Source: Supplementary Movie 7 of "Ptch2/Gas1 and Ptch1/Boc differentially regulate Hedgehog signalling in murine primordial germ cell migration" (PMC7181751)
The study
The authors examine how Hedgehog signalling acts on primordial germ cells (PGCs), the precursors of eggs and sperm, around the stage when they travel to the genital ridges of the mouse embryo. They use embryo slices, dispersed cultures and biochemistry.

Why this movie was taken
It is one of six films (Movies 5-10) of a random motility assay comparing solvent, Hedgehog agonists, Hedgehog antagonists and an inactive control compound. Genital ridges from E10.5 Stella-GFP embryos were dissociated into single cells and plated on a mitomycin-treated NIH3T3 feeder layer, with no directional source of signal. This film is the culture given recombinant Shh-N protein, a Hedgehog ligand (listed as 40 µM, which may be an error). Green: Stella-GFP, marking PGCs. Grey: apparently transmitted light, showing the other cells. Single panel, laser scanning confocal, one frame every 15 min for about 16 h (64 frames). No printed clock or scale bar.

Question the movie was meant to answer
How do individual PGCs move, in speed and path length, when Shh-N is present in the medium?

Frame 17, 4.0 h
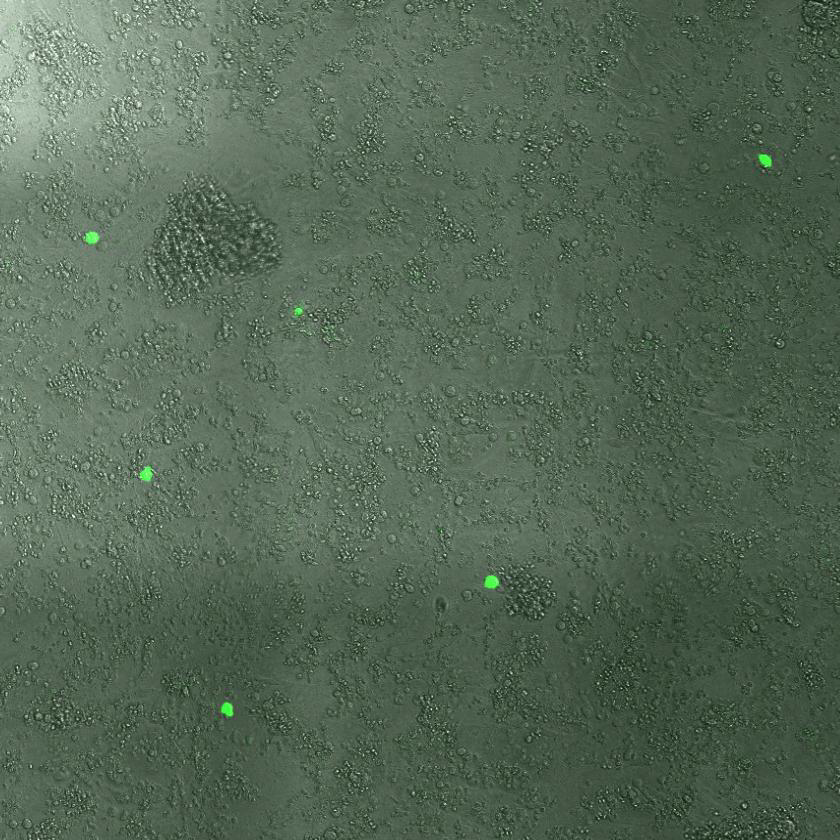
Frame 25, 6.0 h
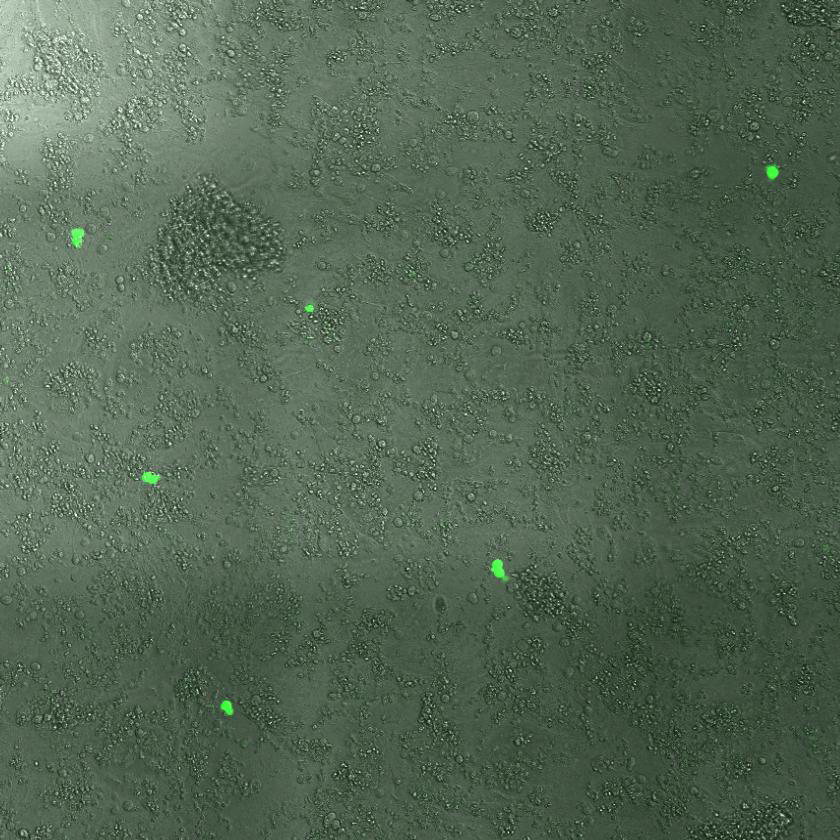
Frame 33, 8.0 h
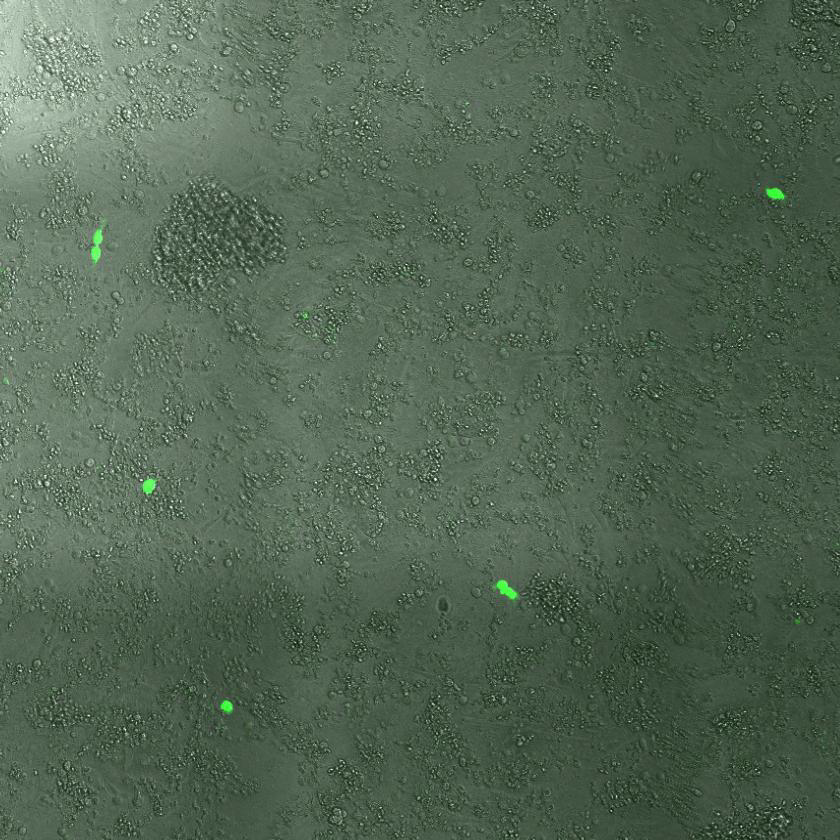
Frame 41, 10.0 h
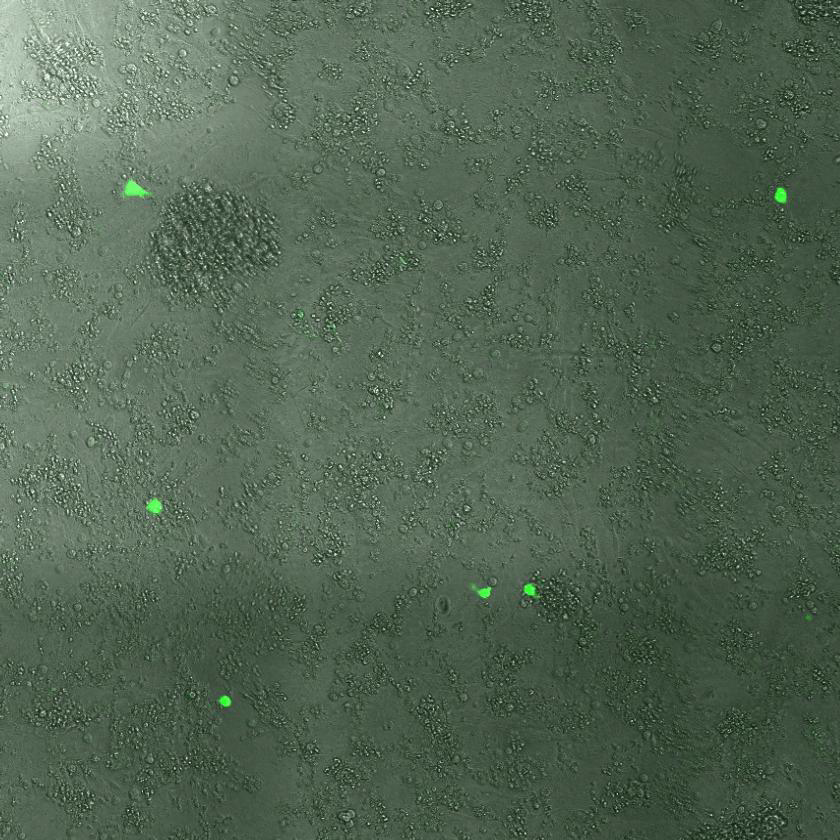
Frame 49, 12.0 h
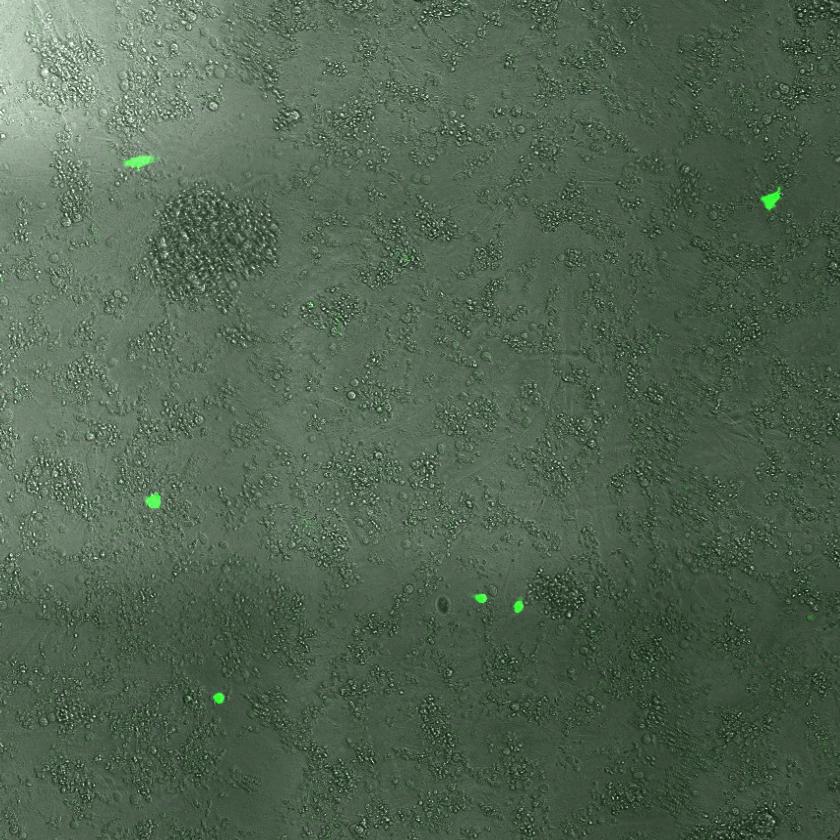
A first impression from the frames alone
Two separated PGC bodies come back together and then behave as one larger cell. Seen: the round cell becomes a doublet by 4.5 h. By 6.8-7.0 h two bodies lie apart, each with a process pointing away from the other. They close up at 7.5 h, lie end to end and drawn out at 8.0 h, and form one broader outline at 8.5 h. From then on there is a single outline with one polarity that stretches and gathers as a unit. Established: mouse germ cells form cysts joined by intercellular bridges from about the time they reach the gonad, and incomplete or regressed cytokinesis gives binucleate cells. Inference: three explanations fit, namely recoil along an unresolved bridge, renewed adhesion with one sister leading, and true merging by late cytokinesis failure or fusion. The outward repolarisation followed by return suits an elastic tether. The merged outline looks roughly as large as both bodies together, by eye only.

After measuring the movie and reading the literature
Divided germ cells rejoin and travel as one
In one film a mouse germ-cell precursor became two bodies that moved about two cell widths apart, came back together within about an hour and a half, and then crawled on for seven hours looking like one larger cell, though the film cannot show whether they truly fused or only stuck together.

Primordial germ cells normally travel as single cells and become linked to their sisters when they form cysts around arrival at the gonad. Here one PGC, cultured on feeder cells with Shh-N, seems to do both in turn. Whether its two halves fuse cannot be tested: the film has no nuclear or membrane label, no z-stack and clipped GFP.

The event itself is real. A single round body for 4.25 h becomes a doublet at frame 19, and two bodies lie apart in frames 27-31, up to about 28 px between centres, roughly two body diameters. They touch end to end in frames 32-34 and become one compact outline at frame 35. That outline migrates for 7.25 h, to the end of the film, with one polarity. Area is roughly kept through the junction (344, 304, 332 px), and no second body is left behind. The reported outward-pointing process holds for the lower body only.

What it means is less clear. Size cannot prove two-cell content, because a PGC elsewhere in the film that is never seen to divide spreads to the same area. Compression hides any thin bridge. The grey channel shows mostly one outline after joining, but is too coarse for nuclei or an internal membrane, and a shape test missed most frames of a known touching doublet (6/24 detected).

Across six films, 2 of 7 pairs noticed to part came back together; 5 stayed two. The other returning pair, in Movie 8 with cyclopamine, is apart in frames 41-45, rejoins and keeps a visible waist in 7 of 18 frames. A doublet in Movie 9, with vismodegib, collapses into one body without ever parting. Rejoining therefore does not require Shh-N; with one film per condition, frequencies cannot be compared.

I favour bodies, probably sisters, re-adhering or remaining bridged and moving as a tight pair (about 60%). True merging is a serious rival (about 27%); loss of one body is less likely (about 10%). The Movie 8 waist supports a pair; the abrupt, lasting single outline in Movie 7 supports merging.

The passages and Fig. 2 opened in the source do not mention it; the Supplementary Information was not opened. The nearest paper opened describes incomplete cytokinesis from E10.5, possibly flexible early bridges, and syncytia when TEX14 is absent. What is left as new is a live sequence of PGC bodies parting and returning: a new case of a known kind.

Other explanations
1. True merging into one, probably binucleate, cell by a reopened bridge, late cytokinesis regression or fusion: about 27%. For: abrupt change from dumbbell to compact outline in 15 min (frames 34-35), area kept, mostly single grey outline, unitary polarity for 7.25 h. Movie 9 shows a dumbbell collapsing to one body that later spreads to 320-432 px. Against: no nuclei or membranes visible; a lone PGC reaches the same area by spreading; the one full repeat (Movie 8) keeps a waist; in Movie 9 area first falls to 160 px, below the roughly 240 px of the undivided cell, which suits one body above the other or out of focus.
2. One sister lost from the optical plane, dead or engulfed while the other spreads: about 10%. For: spreading alone gives this area. Against: no lasting area drop at the junction, no debris or fading body; another PGC here dims gradually over hours.
3. Two unrelated PGCs or a lobed single cell: about 3%. Against: one round body for 18 frames, then two with a clear gap.
4. An effect particular to Shh-N: not supported; the full repeat is under an antagonist. One film per condition cannot test frequency.
Elastic recoil along a tether: cannot tell. No bridge is visible but compression would hide one; the sideways process on the upper body gives it little support.

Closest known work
PMC8249907 (opened, passages read) is the nearest paper: mouse PGCs proliferate with incomplete cytokinesis from E10.5; early bridges are about half TEX14-negative and may be flexible; without TEX14, germ cells form syncytia or have fragmented membranes. Same: sister germ cells can remain connected, and syncytia are possible. Left as new: a live sequence of two PGC bodies parting and returning (2 of 7 parted pairs); the passages read are from fixed tissue and mutants and show no such sequence.
Not opened, abstracts only: PMC10465921 (human fetal germ cells can form multinucleated syncytia); PMC9669650 (review of incomplete cytokinesis in germ lines); PMC6053125 (binucleate C. elegans germ cells); PMC12978699 (mouse cysts with a fusome-like structure); PMC12998503 (mouse PGC migration E7.5-E9.5, sister behaviour unchecked).
Source PMC7181751 (read by passages).

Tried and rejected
Integrated GFP before and after (the first reader's test): rejected because every body is clipped at 255, so it repeats area. Area as proof of two-cell content: rejected because a lone PGC spreads to the same size. Faint bridge along the line between bodies: uninterpretable because of compression ringing. Two-lobe shape test: picks up the open dumbbell (3/3) but only 6/24 frames of a known touching doublet, so its negative does not count. Grey-channel view for two nuclei: too coarse. Need for Shh-N: rejected by the repeat in cyclopamine.

